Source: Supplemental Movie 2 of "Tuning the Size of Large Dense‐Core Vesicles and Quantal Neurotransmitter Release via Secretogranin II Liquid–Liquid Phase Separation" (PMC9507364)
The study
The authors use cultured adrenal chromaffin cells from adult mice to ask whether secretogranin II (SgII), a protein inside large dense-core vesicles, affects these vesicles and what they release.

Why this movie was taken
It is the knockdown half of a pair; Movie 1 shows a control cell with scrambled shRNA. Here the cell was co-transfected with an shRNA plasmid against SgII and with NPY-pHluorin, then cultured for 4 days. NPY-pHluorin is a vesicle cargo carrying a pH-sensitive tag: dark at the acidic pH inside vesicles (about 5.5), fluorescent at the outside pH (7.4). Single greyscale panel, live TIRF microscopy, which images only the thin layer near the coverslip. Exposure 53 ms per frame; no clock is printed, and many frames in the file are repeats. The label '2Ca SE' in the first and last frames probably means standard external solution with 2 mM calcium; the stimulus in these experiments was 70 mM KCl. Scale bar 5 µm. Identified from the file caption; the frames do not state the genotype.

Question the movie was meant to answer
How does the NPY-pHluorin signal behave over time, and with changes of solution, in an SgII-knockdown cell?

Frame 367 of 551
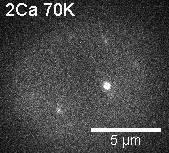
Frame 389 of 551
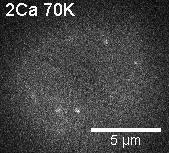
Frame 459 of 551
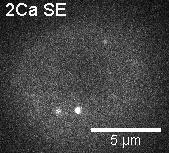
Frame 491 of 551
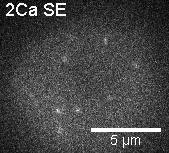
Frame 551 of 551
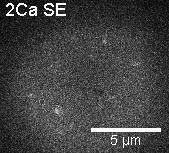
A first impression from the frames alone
One vesicle brightens for over a second across the washout, stays lit for seconds, then drops in standard solution. The signal emerges late in high potassium, keeps climbing after the label returns to standard solution, holds for over 4 s and falls at about 488-491, with a tail of roughly 0.5 s. Lumen neutralisation through an ordinary pore should take far less than a second, so the rise suggests a very restricted or flickering pore, or slow approach to the coverslip. The late loss without a new depolarising solution suggests that cargo escape can be uncoupled in time from the stimulus.

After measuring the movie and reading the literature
A vesicle signal that brightens slowly, then vanishes
In one SgII-knockdown cell, one of 20 measured vesicle signals brightened gradually for about five seconds across the change back to resting solution and then faded within about a second; a narrow opening or slow movement toward the glass could each explain it, and this movie cannot separate them.

The tests that would identify the cause cannot be run on this file: no acid pulse, no pH-insensitive cargo label, no second TIRF angle. The one usable test, for a cloud of escaping cargo at the fall, found only noise and had no validated positive control. What follows describes one event, in one knockdown cell.

A dark site 1.36 µm from a persistent bright spot began to glow at about frames 371-378, late in high potassium. It was still brightening when the label returned to standard solution at 391, and was gone by about 498. It reached about 28 times the local noise, moved laterally by no more than 0.7 pixel, and a neighbouring spot did not brighten with it. There are no exact repeated frames.

The first reader's four-second hold is wrong. The centre is clipped at the display maximum. The surrounding, almost unclipped ring climbs until frame 472 and then falls. The same ring is flat during a ten-second control event, so the climb is not built into the measure. The event is a climb of about five seconds followed by loss within about a second.

The climb is rare in these data: 1 of 20 knockdown events and 0 of 18 control events. I withdrew a second candidate, because its frames show a faint object followed by a quick flash. The counts give no evidence of a genotype effect. Long-lit signals with late loss occur in the control too, one lasting 10.8 s, and both cells start new events after the washout label. Fluorescence after washout is therefore ordinary, and the label may not mark solution arrival at the cell.

My preferred account, about 45%, is a restricted pore that let the vesicle interior neutralise slowly, followed by escape or closure. Movement of an already bright compartment toward and away from the glass is nearly as plausible, about 30%; the shape of the rise does not separate them. Late cargo escape is not shown.

The source paper does not report it in what I viewed: it defines events as abrupt, and Fig 1G and Fig S1H show signals of about a second. Figs 5 and 6 contain no such imaging. The nearest paper I opened reports neutralising flashes of several seconds before peptide loss in beta-cells. NPY-pHluorin events over five seconds in neurons and late pore closure in chromaffin cells are also known. What remains is one unusually slow climb, cause unknown.

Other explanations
(1) Axial approach then retreat of an already neutral, bright compartment, about 30%. For: gradual rise and fall, no resolved cloud, xy nearly fixed. Against: needs a neutral compartment; acidic vesicles are dark with this probe. Untested. (2) Several vesicles or cargo accumulating at one site, about 13%. For: ring brightness climbs for seconds; fitted x shifts 0.6 px. Against: no clear steps. (3) Sealed vesicle alkalinising by proton leak, about 10%: untested. (4) Focus drift, noise or repeated frames, about 2%: neighbour flat, no repeats. Clipping is shown to make the plateau but cannot make the slow unclipped rise.

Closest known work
Nearest: PMC6557626 (opened by passages), beta-cells in high K+: the flash of an NPY label can last several seconds before sudden cargo loss; mean release time 0.87 s, longer with forskolin. Same: neutralisation separated from peptide loss. Differs: cell type, probe, sudden cargo loss. Left as new: only a single multi-second climb in 1 of 20 events, cause unknown. PMC4474633 (opened by passages): NPY-FP flash, fitted with an exponential rise then release. PMC5814729 (opened by passages): NPY-pHluorin in chromogranin A/B-null neurons, transient (to 5 s) and persistent (over 5 s) events, durations unchanged; a sharp rise was required. PMC11166961 (opened by passages): chromaffin close-, stay- and shrink-fusion, closure 0.05-30 s after fusion. PMC3734226, PMC8631473, PMC7930027: abstracts in search results only, not opened.

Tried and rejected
Second slow riser (59,64), counted in my first draft (20-21 frames): rejected. Frames show a faint object from about 464 and then a flash mainly within 492-494. Even counted, 2/20 v 0/18 gives p = 0.49. Spread positive control: tried on all events; high ratios occur in weak or neighbour-contaminated traces, so no valid control and absence of a cloud is weak evidence. Ring rise times are themselves affected by neighbours, for example control (72,95), onset to maximum 59 frames. Saturation-masked Gaussian fit: too noisy. Persistent-spot dip at 320-340: probably annulus contamination by event (104,64), not used. Log versus linear rise: not discriminating. Event lists are thresholded and not exhaustive.

